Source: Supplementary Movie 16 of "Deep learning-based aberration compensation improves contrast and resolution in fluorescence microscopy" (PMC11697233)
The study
The authors train neural networks ("DeAbe") on shallow, sharp image planes that have been artificially blurred, then apply them to whole image volumes from several microscopes and samples, including C. elegans.

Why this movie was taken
It is one of three recordings (Movies 15-17) of calcium signals in a living, partially immobilised day-1 adult C. elegans, glued between coverslips. Strain ABA0001 (lite-1 mutant) carries ceh-24p::GCaMP6s::mKate2; the channel filmed is GCaMP6s, a calcium sensor in neurons that is brighter when calcium rises. The worm head was imaged by instant SIM at about 1.5 volumes per second. Top: raw data; bottom: the same data after DeAbe. Right: enlargements of the red boxes. Colour appears to run from dark blue (dim) through green to yellow-white (bright). Purple arrows are the authors' pointers. View is lateral (XY); whether single plane or projection is not stated. Printed clock: 9.3 to 54.7 s, about 0.67 s per frame. Scale bars 10 µm.

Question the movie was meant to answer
How do position, shape and GCaMP brightness of labelled structures in the head change over time, and how do the raw and processed versions compare?

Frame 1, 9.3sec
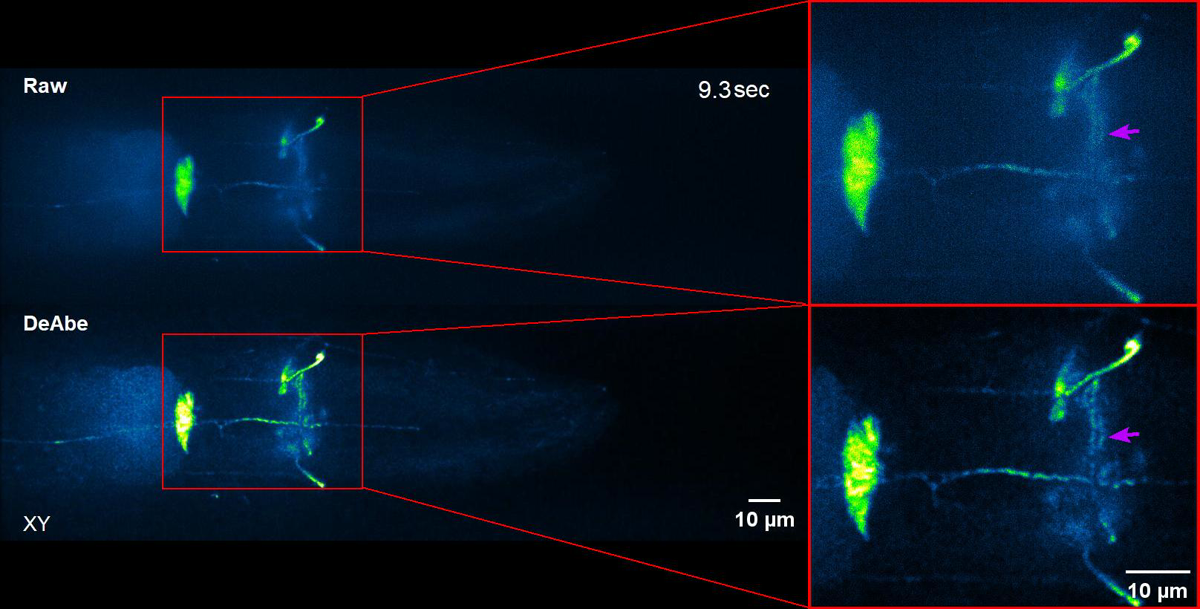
This is an adult worm's head, with the tip to the right and the autofluorescent front of the intestine to the left. In other work, ceh-24 drives expression in the four SIA, four SIB and two ventral SMD (SMDV) neurons, and in the pharyngeal muscle m8 (PMC5384828). SMDV calcium rises in ventral head bends, opposite in phase to the dorsal SMDD pair (PMC6010301), but SMDD is not in that list, so the alternating partner is probably unlabelled here. The four SIA neurons, in larvae, peak at the same time (PMC5384828). When these cells depolarise, calcium enters and GCaMP6s brightens. The lite-1 mutation reduces responses to the blue imaging light, and gluing limits bending, so the recording asks what activity and residual motion remain.

The head now lies nearly straight. The bright transverse body against the intestine is probably m8, at the rear of the pharynx, rather than a neuron. About 35 µm ahead, labelled neurites run across the head in the nerve ring (arrow), beside likely neuronal cell bodies, while a thin, branched longitudinal process links this region toward the rear. The ring is much dimmer than m8, but one frame cannot separate calcium from expression, cell thickness or focus. DeAbe separates strands within the ring that the raw image blurs together; its beaded texture may partly reflect processing.

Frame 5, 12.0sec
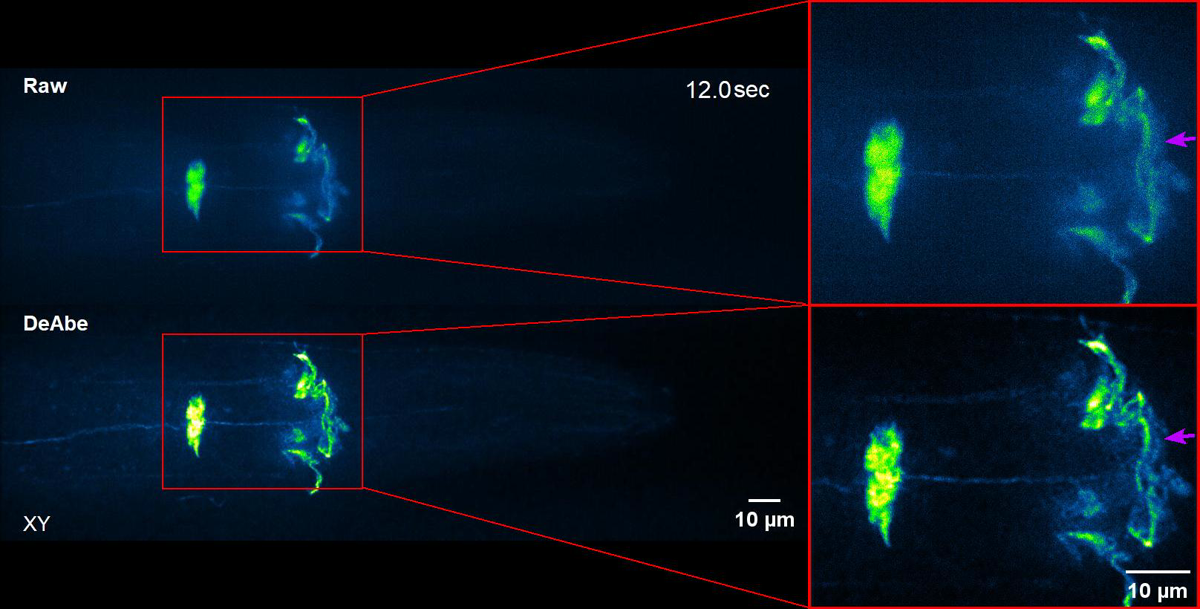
The worm is still moving inside the glue: its head tip sways to one side and then the other by 10.7 s, then reaches forward by roughly 16 µm, probably through head and neck muscle contraction. The nerve ring advances more than m8, so the distance between them grows by about 5 µm, and the once-wavy longitudinal process is pulled nearly straight. The outer ends of the lateral processes instead move backward, and these processes fold abruptly between 10.0 and 10.7 s. The ring and pharynx therefore seem to slide relative to the body wall, with the neurites bending to absorb the shear.

Labelled neurons on both sides brighten together as the head extends. In raw data the cells opposite the bright group roughly double from 9.3 to 12.0 s, and the bright group and the ring (arrow) each gain about 45%, while m8 stays constant, which argues against a global intensity change. The rise begins at 10.7 s, when the longitudinal process and its side branch still look as they did before. A shared calcium rise in SIA, SIB or SMDV would explain this well. The opposite cells also sharpen and the intestinal glow fades, so a depth change could add to it.

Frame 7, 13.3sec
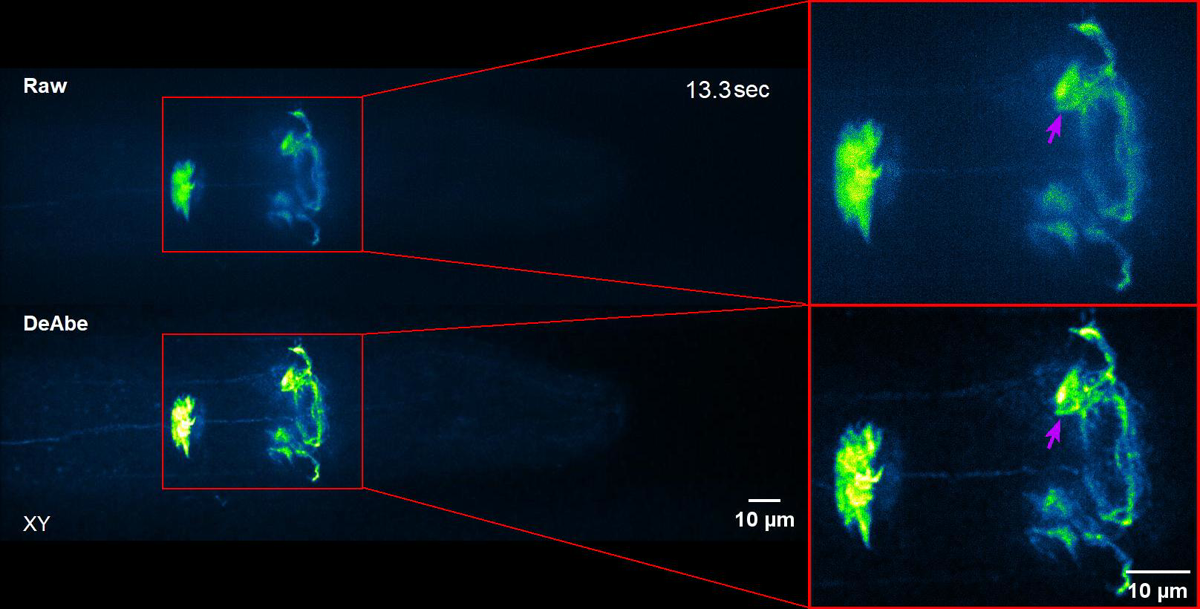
The worm reverses its forward reach: the head tip pulls back by roughly 13 µm, almost all of it after 12.7 s, probably through head and neck muscle contraction. m8 and the nerve ring retreat only about 3-4 µm, while the outer ends of the lateral processes barely shift, so the internal organs again slide past the body wall. m8 also becomes broader and jagged at its front, from contraction, tilt or motion during volume capture.

The ring opens from a narrow band into a loop with two strands about 6 µm apart, as if it tilted to show its near and far sides. This favours a depth projection, so tilt and strand overlap now rival simple defocus as an explanation for the earlier ring brightening.

The arrowed cell body brightens by 13.3 s in raw and DeAbe, more than its counterparts across the head. Calcium may be rising in one group of neurons, but its two lobes also merge, so overlap could contribute.

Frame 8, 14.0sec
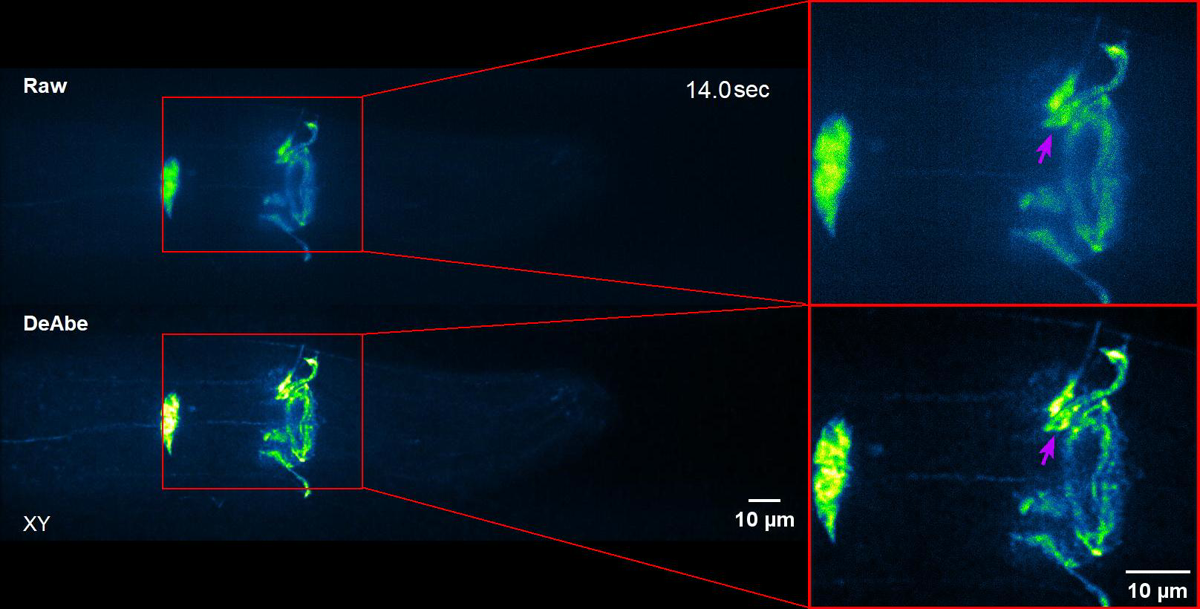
The worm is still pulling back, more slowly at the tip (about 5 µm), and its nerve ring now also shifts sideways. m8 retreats about 4 µm with little sideways movement. The ring retreats about 3 µm but moves sideways by 4-5 µm, and its attached lateral processes follow: the one beside the arrowed cell curves inward as a smooth hook, while the opposite one straightens and extends outward. A roll or slight neck bend, from uneven muscle contraction, would explain this better than simple sliding along the body axis.

m8 becomes narrower and smooth-edged again, so its jagged front was probably transient motion distortion or a brief contraction.

The arrowed cell body separates again into elongated lobes, exposing a thin process beside it, yet the raw signal of its group does not fall, so overlap explains its brightening less well than it seemed. The cells across the head also climb a little further, and the summed raw signal of ring and cell bodies is now about twice that at 9.3 s, while m8 is unchanged. A calcium rise shared by both sides becomes more plausible, although the changing neck posture could still contribute.

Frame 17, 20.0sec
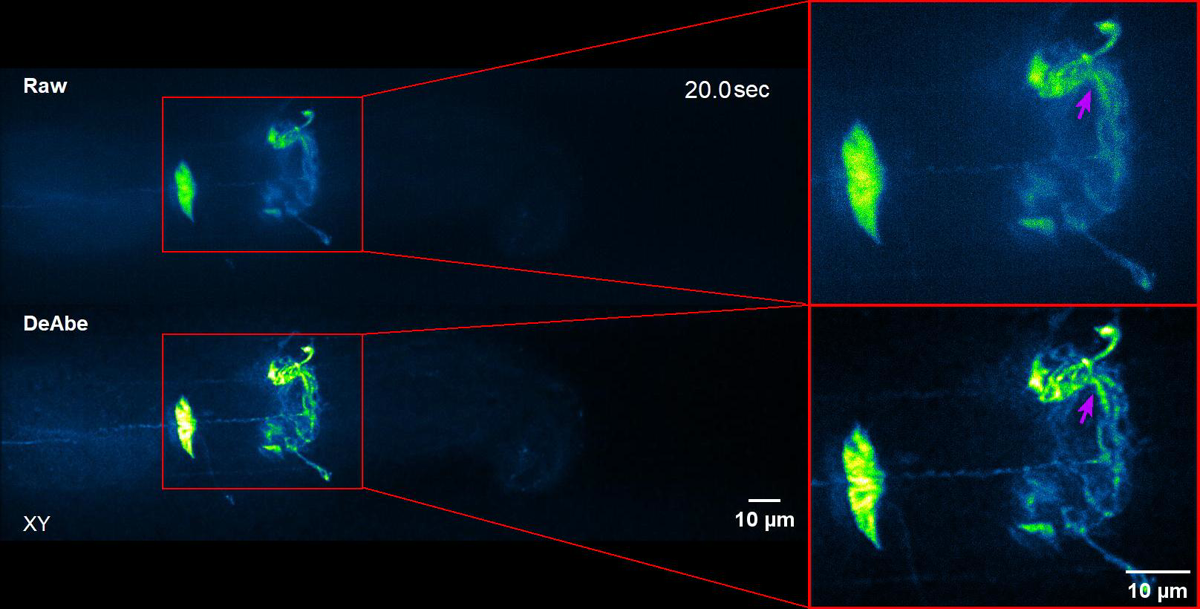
The worm is now swinging its head tip from side to side, probably through alternating contraction of opposed head muscles. The tip bends away from the arrowed neurons at 14.7 s, toward them at 16.0 s and away again by 17.3-18.0 s, nearly straightens at 18.7 s, then curls away once more. The pharynx slides back and forth meanwhile: m8 lies back until 17.3 s, jumps forward by roughly 6 µm within 0.7 s, slips back at 19.3 s and jumps forward again by 20.0 s. The nerve ring moves less, so the rear pharynx closes on it with each jump.

At 18.0 s the arrowed group, drawn into a narrow wedge, folds into a broad cluster whose neurites can be followed into the ring; the same change recurs at 20.0 s. A beaded longitudinal process, probably in a sublateral cord carrying SIA, SIB or SMDV axons, also becomes distinct from ring to m8. Its abrupt appearance with this movement favours a depth change or roll over calcium.

The arrowed neurons, the ring and the cells across the head all stay near their raised level through both bend directions. These frames therefore show no clear bend-locked calcium alternation, but a sustained elevation on both sides.

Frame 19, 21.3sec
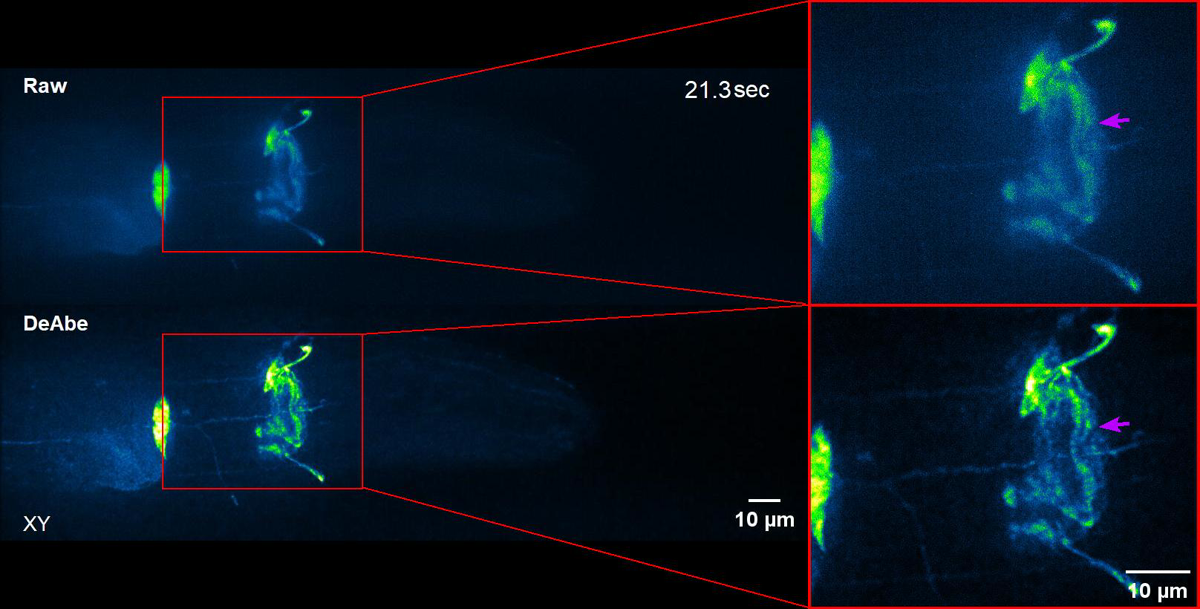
The worm lets go of its forward reach and retracts its pharynx while the curled head tip uncurls. By 20.7 s the tip has extended, still angled away from the arrowed neurons, and by 21.3 s the head lies nearly straight. Between those times m8 jumps back about 7 µm and the nerve ring about 5 µm. The outer ends of the lateral processes hardly follow, so the hooked process is pulled straighter, further evidence that they are tethered to the body wall.

At 20.7 s m8 is broad, with a jagged front, then turns slim and smooth after the jump. The same sequence accompanied the earlier pull-back, so it probably marks fast motion during volume capture or a brief pharyngeal contraction.

The arrowed neurons split into two groups, then pack into a wedge as the ring's strands draw together. The newly arrowed ring neurites look brighter than at 20.7 s, but this packing could explain that without calcium. A labelled process now also appears ahead of the ring, probably exposed by a roll.

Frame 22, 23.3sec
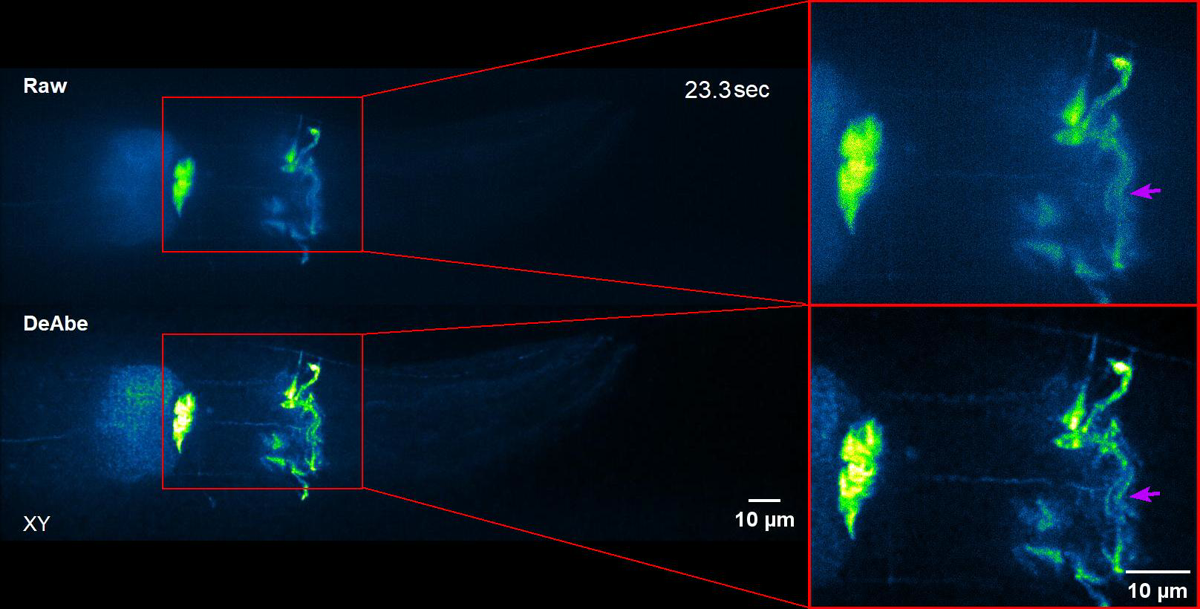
The worm starts another forward reach and this time bends its head toward the brighter neuron group, probably as head muscles on that side shorten. The tip extends nearly straight by 22.0 s, then swings over and holds the bend through 23.3 s. m8 ends about 7 µm further forward and the ring about 6 µm, while the ring, but not m8, shifts sideways by roughly 5 µm, away from the side the tip bends toward. The neck is probably bowing out or rolling. The hooked lateral process folds more tightly, and a second, thin process now links the bright cells to a faint longitudinal strand near the body wall.

The ring goes from a narrow band to an open loop to one wavy strand, so its tilt keeps changing. Neither the arrowed neurites nor the bright cells clearly brighten with the bend, so no calcium rise stands out.

m8 broadens and turns jagged at 22.0 s as it starts forward, so this shape is not specific to pull-back; motion distortion or contraction remains possible.

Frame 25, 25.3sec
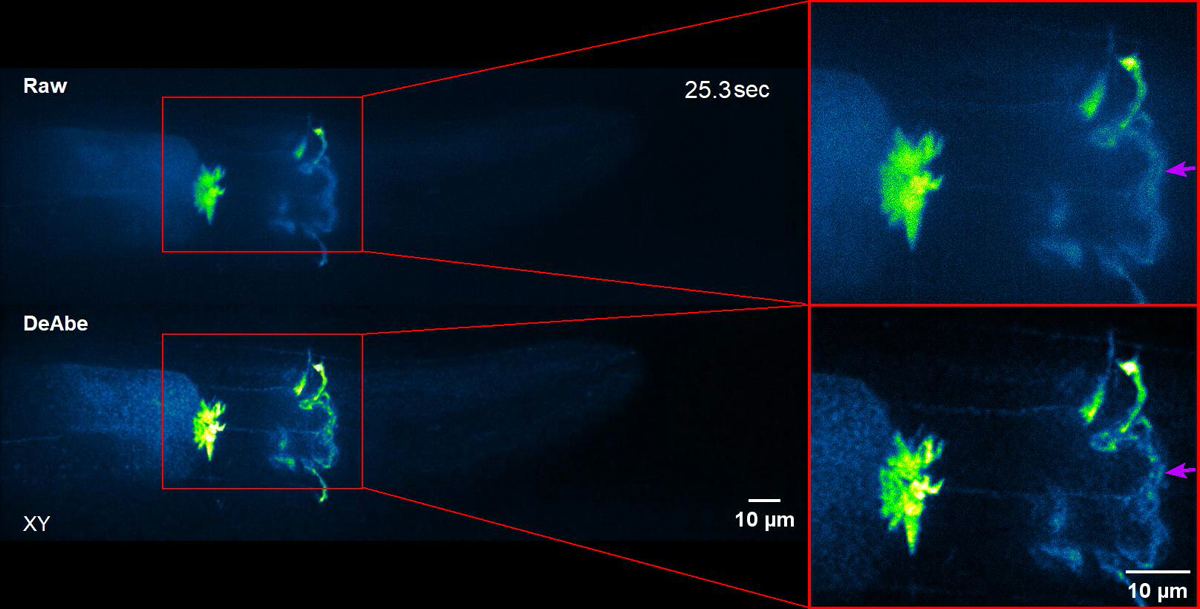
The worm makes a rapid head swing, probably by alternating opposed head muscles, then pushes its rear pharynx forward. Its tip flips away from the brighter neuron group by 24.0 s, returns toward it by 24.7 s and partly straightens by 25.3 s. m8 holds position until 24.7 s, then jumps forward about 8 µm with the front of the intestine, as expected if the two are joined. The nerve ring advances only about 5 µm, so the gap closes again.

m8 rounds up before that jump, then develops finger-like projections at its front that persist through it. Because similar projections appear in two successive volumes, real folding or contraction now looks likelier for this shape than the motion distortion I favoured earlier. m8 covers more area but shows no clear matching brightening.

At 25.3 s the ring and the cells on both sides dim together, losing over a quarter of their summed raw signal in one volume, although the spindle-shaped cell, its outward process and the ring keep much the same layout and the longitudinal process is still faint. A shared fall in calcium explains this more simply than a roll, though tilt or fast motion may contribute. The brighter cells do not visibly alternate with the swing.

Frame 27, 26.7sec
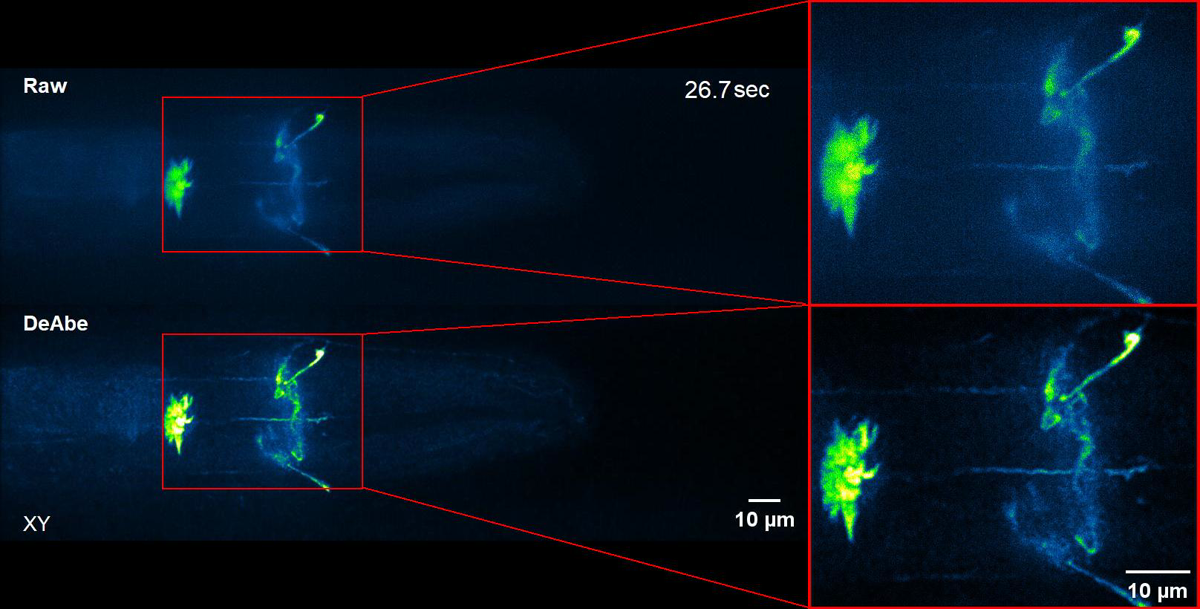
The worm reverses its forward thrust with a strong two-step pull-back, probably driven by body-wall muscle shortening. From 25.3 to 26.7 s the tip retracts about 15 µm and straightens, while m8 and the nerve ring move back about 10-11 µm nearly together, most of m8's shift coming after 26.0 s.

The brightest lateral body stays almost level along the head and moves outward, so its curved process to the ring is drawn out into a straight, oblique line. Its elongated neighbour travels back with the ring, so the two lobes are anchored differently. The opposite process straightens too, which strengthens the case for tethering near the body wall.

m8 keeps its finger-like front through this fast retreat, making real folding likelier than motion distortion or a brief twitch.

The neurons settle at a low level: the bright group loses about another third of its raw signal, and the cells across the head stay dim and turn diffuse. A central longitudinal process crossing the ring becomes distinct only at 26.7 s, even in raw data, probably through a roll or depth change. Because the general dimming had already begun at 25.3 s, before this process appeared, the roll is unlikely to be its only cause, and falling calcium remains the simpler shared explanation.

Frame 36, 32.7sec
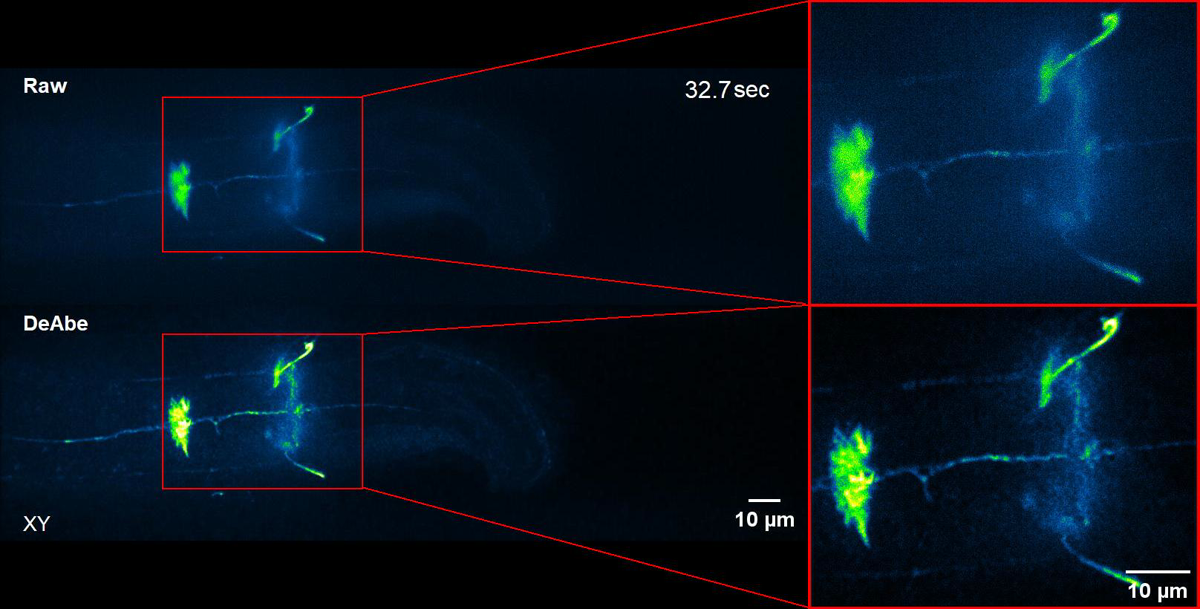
The worm swings its head through two full cycles, bending away from the brighter neurons at 28.0 s, toward them at 29.3 s, away at 30.0 s, toward them at 30.7 s and away again from 31.3 s, with a strong curl by 32.0-32.7 s, as opposed head muscles probably alternate. The neck counters each bend: the bright lateral body shifts by up to about 5 µm sideways, opposite to the tip. m8 slips back about 5 µm by 28.7 s and returns by 32.0 s, keeping a jagged front throughout, so neither a brief twitch nor motion distortion explains that shape well.

The central process becomes traceable from ahead of the ring to well behind m8, with a short side branch, in raw data too. This course supports SIA, SIB or SMDV axons in a sublateral cord. Its gradual appearance favours a roll or depth change, though calcium could add to it.

The ring and the cells on both sides stay at their low level through every swing, so their signal does not follow the bends. A wavy ring strand stands out from 28.7 to 30.7 s, including during the bend away at 30.0 s, and fades by 32.0 s. It is therefore not tightly locked to bend direction, and the ring's changing shape may account for it.

